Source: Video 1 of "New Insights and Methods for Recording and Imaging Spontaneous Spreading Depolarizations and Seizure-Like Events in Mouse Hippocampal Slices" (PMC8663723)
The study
The authors keep acute horizontal hippocampal slices (350 µm, C57BL/6 mice, age 20–36 days) submerged, with flow above and below, in fluid containing 0 mM Mg2+ and 5 mM K+ at about 32°C. They record electrical activity and image spreading depolarization (SD) without a focal stimulus.

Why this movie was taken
It shows one SD by label-free intrinsic optical imaging (transmitted light, 775 nm filter, 4× objective). Left: original brightfield images. Right: the same images as difference from the first (baseline) image, pseudocoloured; warmer colours mean higher light transmission, cooler colours lower. Transmission is used as a readout of cell swelling. The field covers dentate gyrus, CA3, CA2, CA1, subiculum and some cortex; dark diagonal bands are the mesh under the slice. Imaging was started by hand when electrical signs of SD appeared. Images were taken every 0.5 or 1 s (which applies here is not stated); no clock or scale bar is evident in the frames shown.

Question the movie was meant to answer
Does light transmission change across the slice during the event, and if so where, when and for how long?

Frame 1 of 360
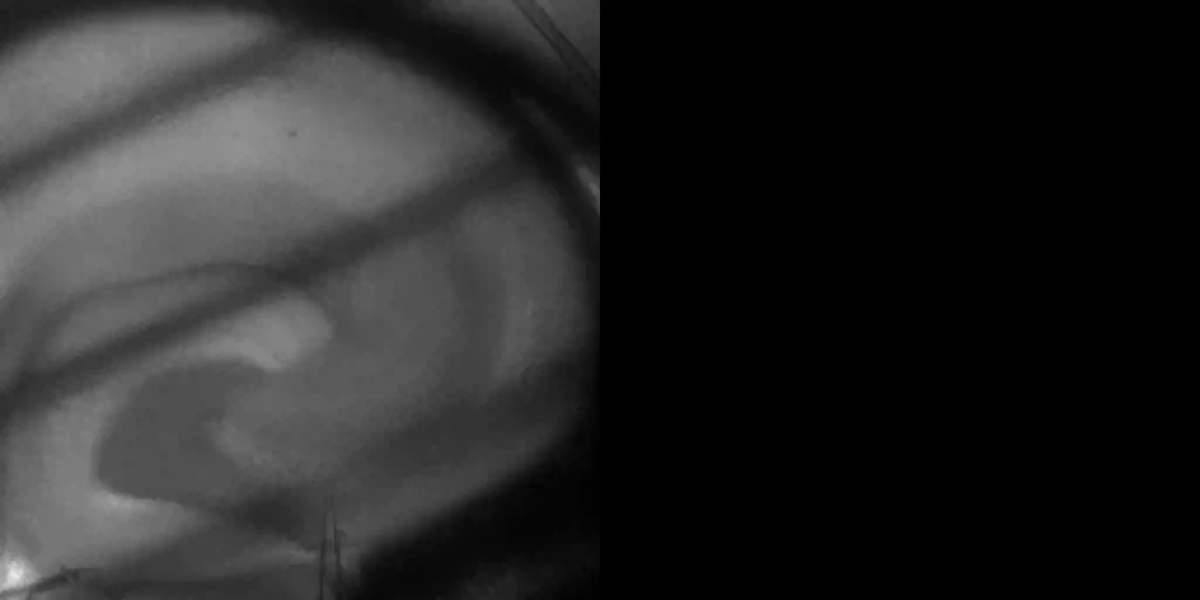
The slice is a living circuit in which dentate granule cells excite CA3 pyramidal cells, CA3 drives CA2 and CA1, and CA1 projects to the subiculum, with astrocytes clearing K+ and glutamate throughout. Normally Na+/K+-ATPase pumps hold the ion gradients, and Mg2+ blocks most NMDA receptors near rest. Here the bath has removed that block, and 5 mM K+ brings neurons closer to threshold, so the network is hyperexcitable without any focal stimulus.

The experiment probes what follows when this balance fails. In spreading depolarization, known from other work, neurons depolarize almost completely, and released K+ and glutamate recruit their neighbours, so a front creeps through grey matter at millimetres per minute. Na+, Cl- and water enter the cells; swelling usually reduces light scattering and raises transmission, whereas dendritic beading can increase scattering and lower it.

In this frame the tissue keeps its curved laminae, the cell-body, dendritic and fibre layers differing in how much light they pass, and no front is evident. The difference image is blank because this frame is its own reference, so that says nothing about whether the cells are at rest. Since recording began on electrical signs of SD, some tissue may already be depolarizing, and any swelling already present would be hidden in the baseline.

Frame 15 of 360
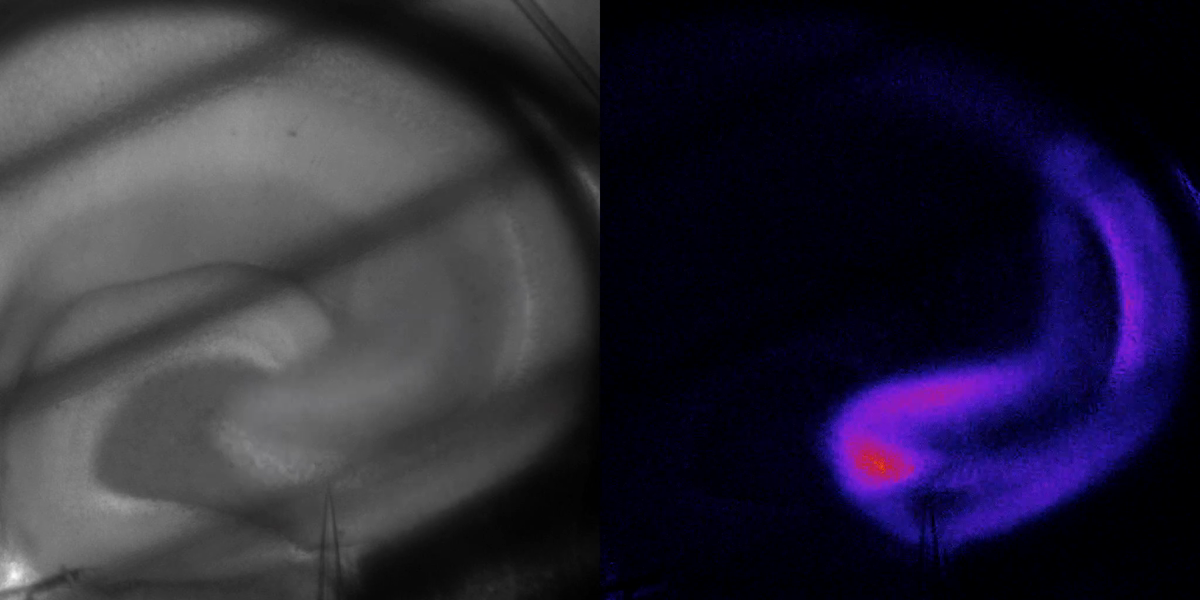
Spreading depolarization appears to be taking hold in CA3 and running toward CA2/CA1, judged from the laminae. A dark strip just inside the cell-body line, fitting stratum lucidum, where mossy fibres end [PMC10443601], follows CA3 round the bend, so the bend is probably distal CA3 passing into CA2. Transmission first rose faintly along the whole CA3-to-CA1 arc, more in CA3 near the hilus and around the bend. That weak, near-synchronous rise probably reflects intense network firing, with K+ uptake swelling astrocytes and neurons.

A much steeper rise then began almost together in CA3 near the electrode and at the bend, so this may not be one wave from one origin. It spread along and across the layers in a few frames. That acceleration fits regenerative depolarization, with Na+, Cl- and water entering faster than the pumps can correct.

CA3 cell bodies beside the hilus, the cell-body line at the bend and an inner band of distal dendrites now change most. The outer band, probably stratum oriens, changes less and is already fading in places, perhaps from early recovery or dendritic beading. The strip of lucidum and proximal dendrites changes least. The dentate gyrus remains near baseline.

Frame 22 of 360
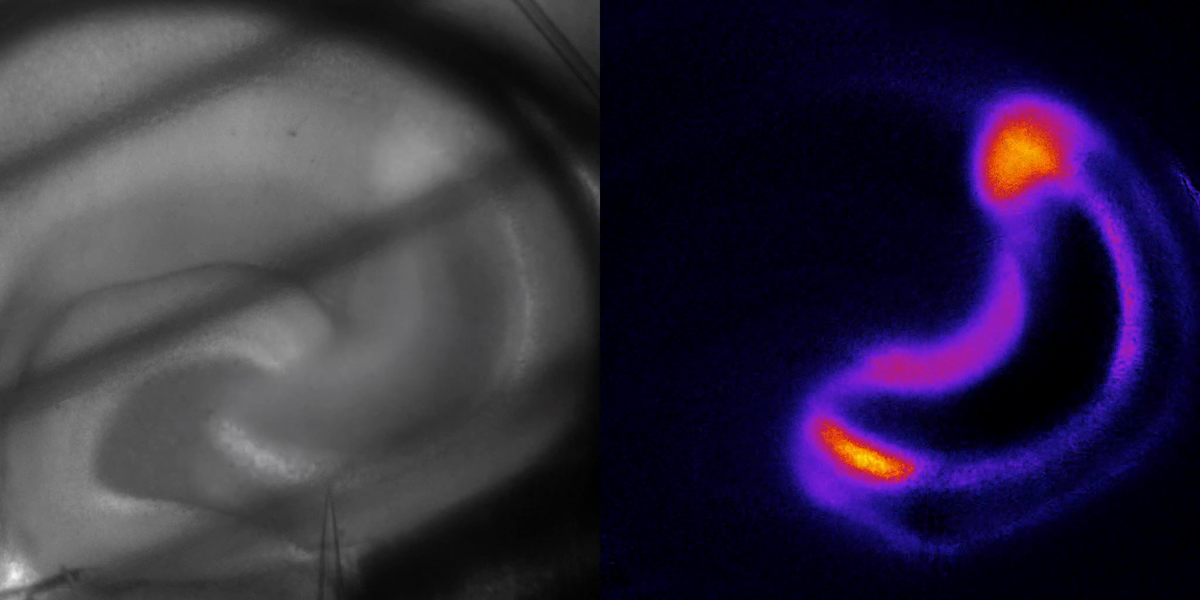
The depolarization is now growing fastest at its CA1 end, where cells across nearly the full tissue depth are swelling. From a faint patch just past the end of the bend, CA1 rose steeply, broadened and crept toward the subiculum, becoming visible even in the raw brightfield image. Its leading edge is sharp, as expected if K+ and glutamate recruit neighbours regeneratively. It could be the advancing front or a second focus.

Behind it the layers diverge. The inner dendritic band's rise travels from CA3 toward CA1, but the dendritic zone between it and the cell bodies has fallen back to or slightly below baseline, and the outermost band has faded. In other preparations, dendritic beads form within seconds of the wave and scatter light, lowering transmission in tissue that is still swollen [PMC3137632]. Beading probably outweighs swelling here too, since pump recovery would be unusually quick.

The granular CA3 stripe near the hilus brightened steeply and is now slowing, and the thin line around the bend persists. Both match pyramidal cell layers, so somata probably stay swollen where dendrites have already lost their gain; the inner band may be lacunosum-moleculare. The dentate remains near baseline.

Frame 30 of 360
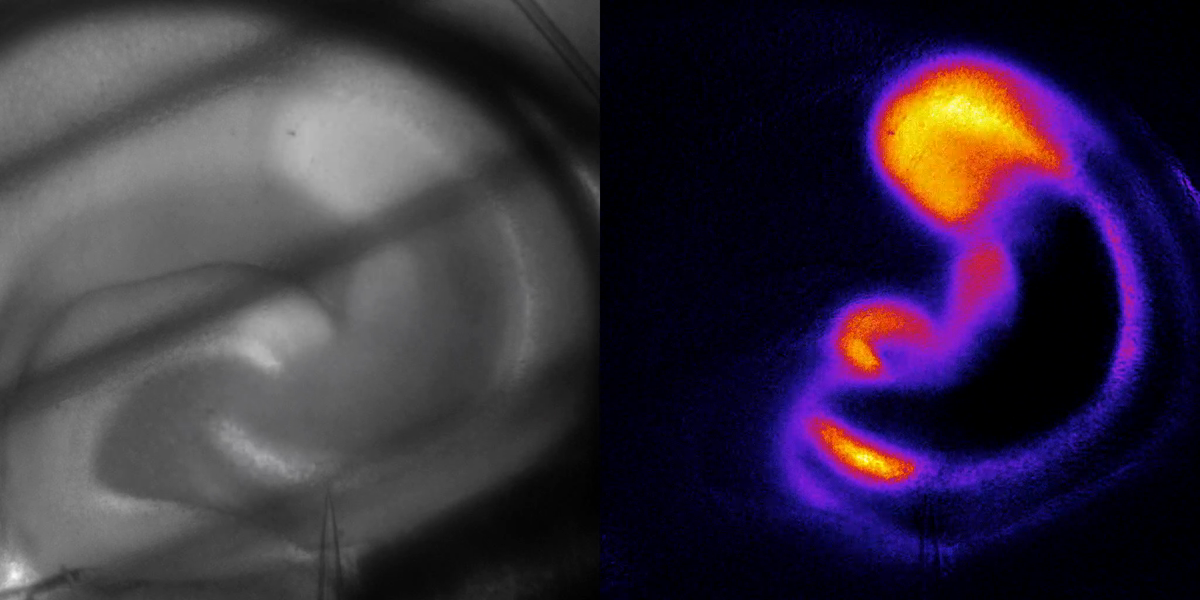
The depolarization is now advancing on two fronts: from distal CA1 toward the subiculum, and into the dentate gyrus. The CA1 patch has kept a sharp leading edge while its swollen area widened steadily and spread in that one direction. It has not run back into CA1, so an advancing front now seems likelier than a second focus. Behind the front, dendritic-layer transmission is beginning to slip, while a strip continuing the CA1 cell-body line stays high, repeating the split seen earlier in the wave's wake.

The dentate is no longer quiet. A small rise where the inner band abuts the tip of the upper blade became a hook, strongest at the end of the likely granule cell layer and curving through the molecular layer. K+ and glutamate probably diffused from depolarized neighbouring dendrites, though arrival through CA3 or the hilus cannot be excluded.

The inner band has faded beside the dentate but risen nearer CA1, as expected of a travelling wave. CA3 somata remain swollen, without visible recovery.

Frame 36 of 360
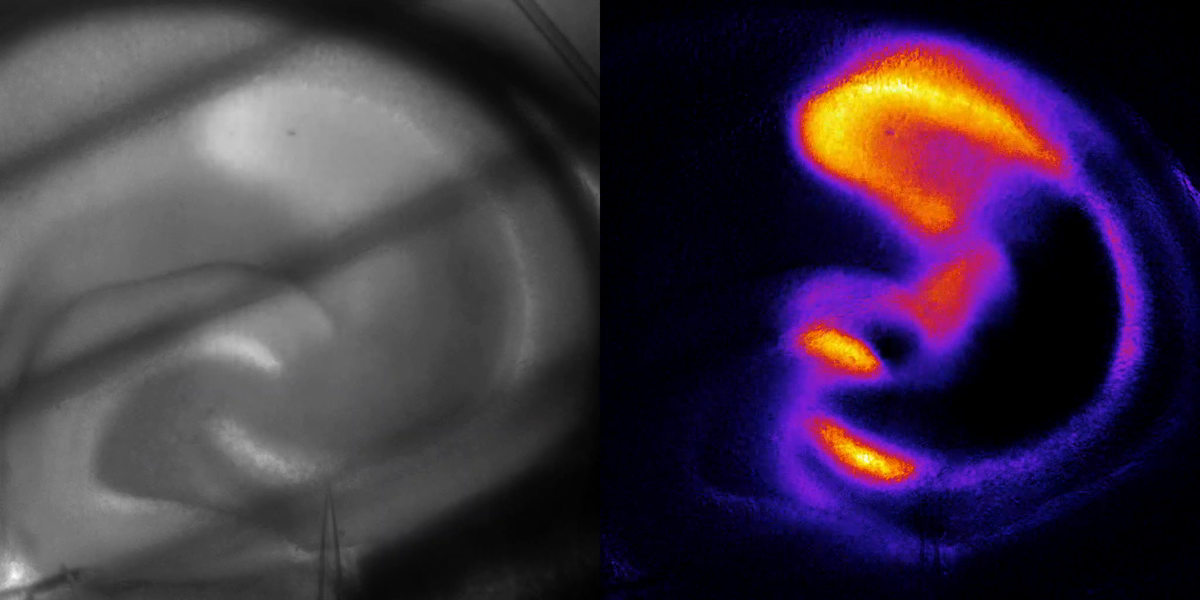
The depolarization keeps advancing toward the subiculum, and its wake now separates into layers. The leading edge moves forward steadily, with freshly swollen tissue just behind it. In the middle of the patch, the dendritic zone loses much of its transmission gain, while the strip continuing the CA1 cell-body line stays high. This repeats the sequence at the bend: all layers swell as the front arrives, then increased scattering, probably from dendritic beading, masks dendritic swelling while somata remain swollen.

The dentate upper blade follows the same pattern. The likely granule cell layer brightens along a lengthening stretch, as the molecular-layer hook around it fades and a small zone at the blade tip drops toward baseline. Depolarization is therefore probably travelling along the blade.

Between the blade tip and CA1, the tissue closest to the fissure now swells strongly. It had stayed near baseline while the older inner band rose beside it and faded, so this is its first recruitment rather than a second swelling of the same cells. It probably received K+ and glutamate from the neighbouring band, though depolarized dentate dendrites across the fissure could have added to it. CA3 somata still show no clear recovery.

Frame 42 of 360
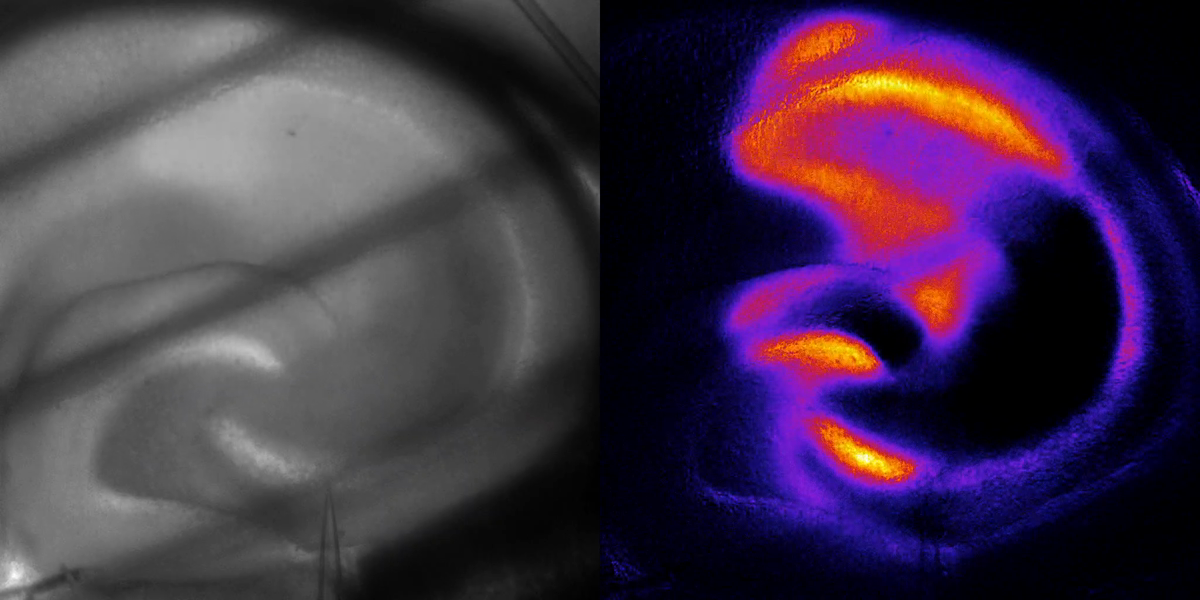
The depolarization now advances on two parallel fronts of similar pace, one toward the subiculum and one along the dentate upper blade, away from its tip. Tissue between them near the fissure is still unrecruited, so each front is probably sustained by its own neurons rather than by K+ crossing over.

Behind the subicular front, the dendritic zone loses more transmission, while the cell-body strip stays high. Newly recruited tissue brightens less than before, perhaps because subicular neurons swell less or are packed differently. Cells on its outer side have also begun swelling, probably as part of the same front, since the mesh shadow may create the gap.

In the dentate, the molecular-layer rise travels ahead, the wake at or below baseline lengthens behind it, and the granule cell layer brightens along the blade, which strengthens the case for propagation there. Beside the fissure, swelling near the blade tip fades at its margins but still climbs in a small core, so cells in that pocket swell late and stay swollen while their neighbours already lose signal. CA3 somata remain swollen.

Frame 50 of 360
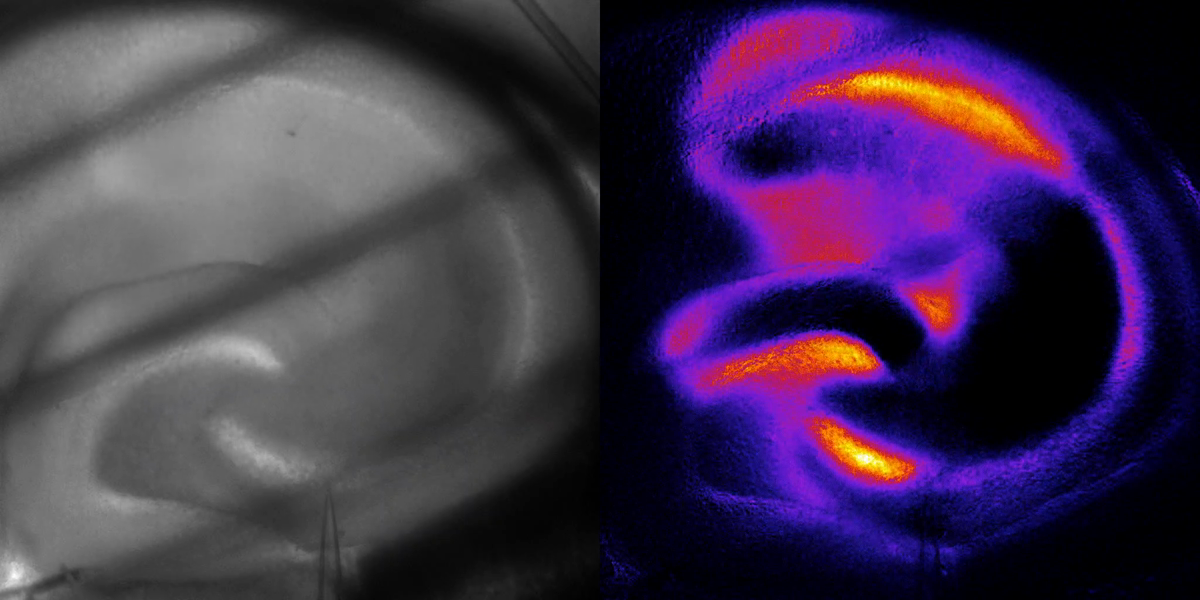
The depolarization keeps advancing on both fronts, but they no longer match: the dentate front has covered clearly more ground, while the subicular front has slowed and its leading rim has weakened. Perhaps subicular neurons are sparser or regain K+ more effectively, making recruitment there less explosive.

Close behind that rim, a dendritic zone has fallen to about baseline, lower than the CA1 dendrites recruited earlier. Time since arrival therefore cannot alone set the loss; local swelling and scattering (probably dendritic beading) must differ between regions. The cell-body strip stays high in CA1 but tapers into a thin, grainy line toward the subiculum, fitting a loosening pyramidal layer.

Beside the fissure, swelling shifts toward the subiculum and fades behind, apart from the persistent core near the blade tip. Along the upper blade, the molecular-layer crest still leads, a dark wake lengthens behind it, and granule cell bodies stay swollen over a growing stretch. CA3 somata show no clear recovery.

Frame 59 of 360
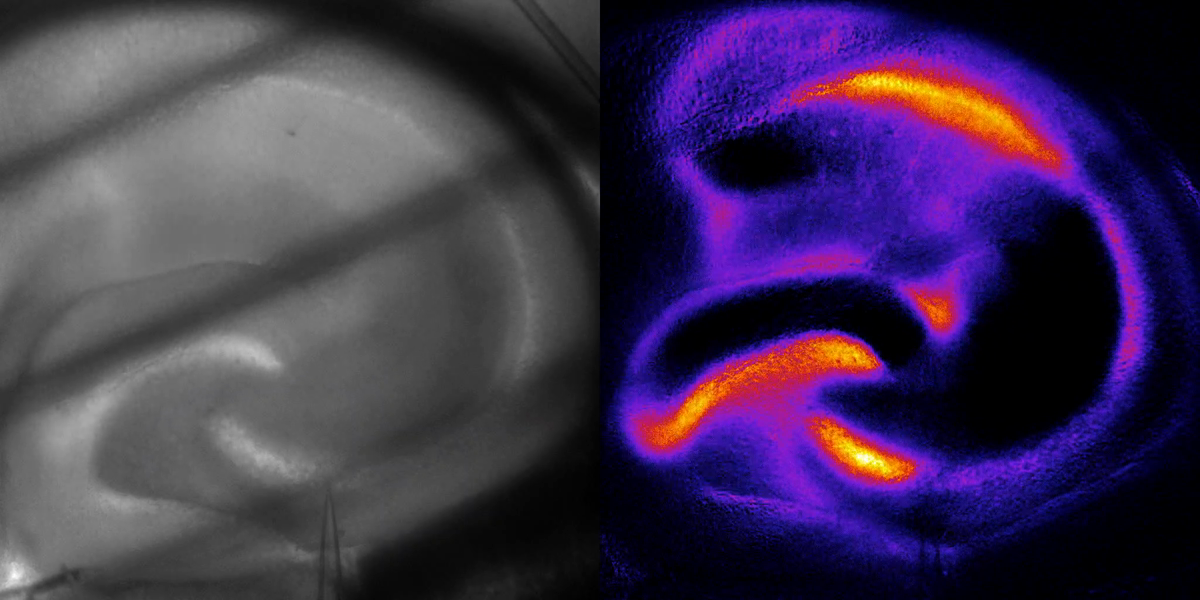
The depolarization is dying out toward the subiculum but still sweeping through the dentate. The subicular front creeps only a little farther, and swelling drops from its outer cap and from the tissue beside the fissure, leaving a weak rim and a thin strip along the fissure. Recruitment there is probably failing: neurons near the edge may release too little K+ and glutamate for the pumps and astrocytes to be overwhelmed. Behind the rim, the dendritic zone falls just below baseline and widens, so increased scattering, not just recovery, probably contributes to the loss.

In the dentate, the front keeps its pace as it rounds from the upper blade toward the crest. The molecular-layer rise still leads by several frames and, relative to the local light, is as large as it was near the blade tip, so each group of dendrites is recruited at full strength; it only looks weaker where the mesh shadow crosses it. Granule cell swelling follows along the curved cell layer and is larger, with the low-transmission dendritic wake close behind. The lower blade remains largely unrecruited. CA3 and CA1 cell-body layers stay swollen, so somatic volume recovery is still not evident.

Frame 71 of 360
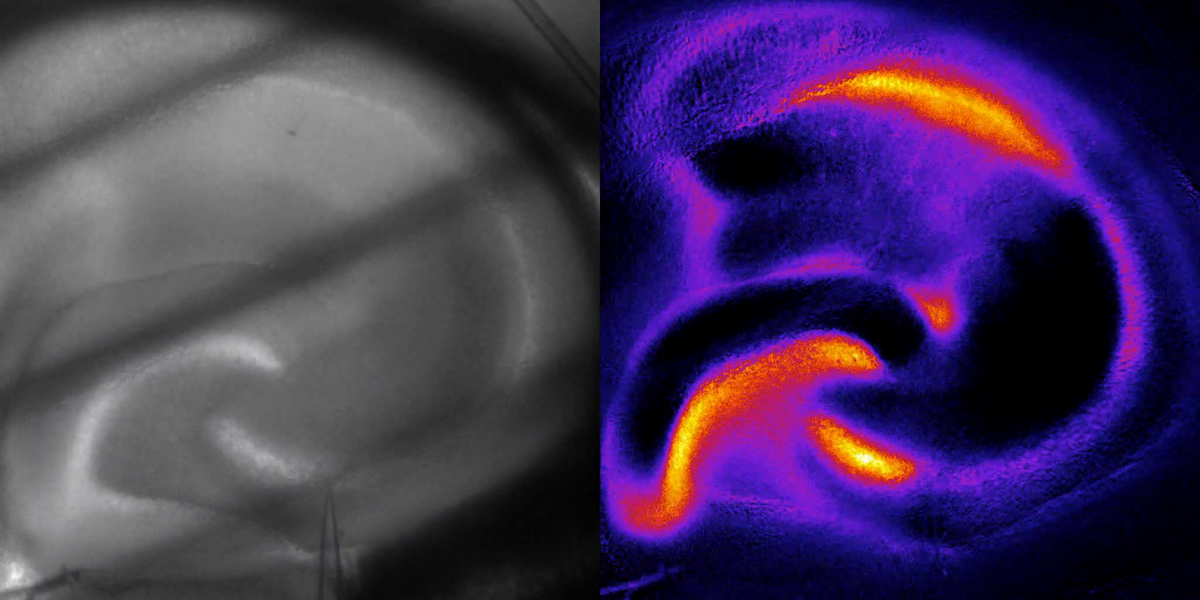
The depolarization is now rounding the dentate crest: granule cells swell in sequence along the curved layer, while most of the lower blade remains unrecruited. The front keeps a fairly steady pace, as expected if each group of neurons regeneratively depolarizes the next. At the crest, the molecular layer rises only a frame or two before the granule cells, a shorter lead than along the upper blade. The granule cell layer lies on the inside of the curve, so its shorter path probably lets the somatic front catch up. Granule cell swelling is stronger here than along the middle of the blade, and the low-transmission dendritic wake extends behind it.

Transmission also rises between the upper blade and CA3, but in a gradient without a sharp edge. Hilar cells and glia may be swelling as they take up K+, although scattered light could contribute.

Toward the subiculum, the outer cap fades further, yet a weak rise of under about 10% still creeps outward from the rim, much more slowly than the dentate front. K+ may be spreading there by diffusion and partial recruitment, with the regenerative front failing. Part of the upper-blade wake nearest the fissure darkens less, a possible first sign of dendritic recovery, whereas CA3 and CA1 cell-body layers remain swollen.

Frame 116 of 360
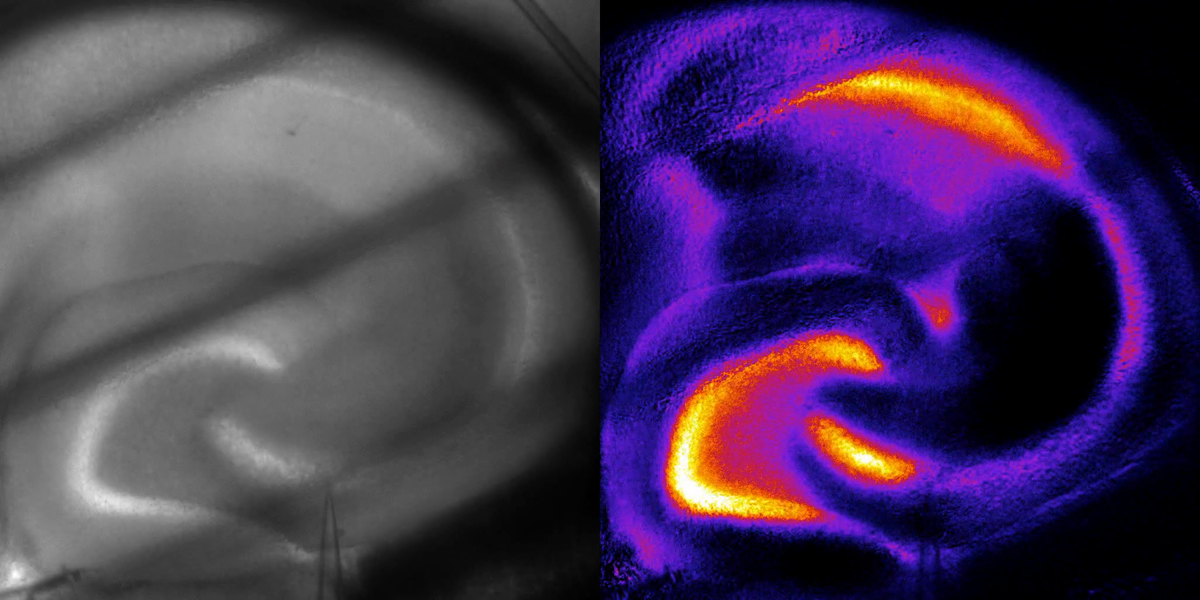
The depolarization has finished its run through the dentate, and the slice is shifting from recruitment to recovery. The front rounded the crest and swept the lower blade without slowing, reaching its far end by about frame 92. Lower-blade dendrites rose as strongly as those of the upper blade, almost together with their granule cells. The front disappeared at the end of the blade, probably because there were no more granule cells to recruit. Granule cell bodies are now swollen along the whole layer, most strongly at the crest. The hilus filled in behind the front and stays elevated, which favours real swelling of hilar cells and glia, although scattered light may still add to it. The weak rim toward the subiculum crept a little farther, then stopped.

The molecular layer of the upper blade and crest regains transmission while the newly invaded lower-blade dendrites stay dark. Dendrites recruited earlier are probably losing their beads as pumps restore ion gradients. The dark subicular zone also lightens. Dendrites around the CA3/CA2 bend, recruited before any of these, are mostly still below baseline and only begin to lighten in their middle and distal parts, so recovery depends on region as well as time. CA3, CA1 and granule cell bodies show no clear volume recovery.

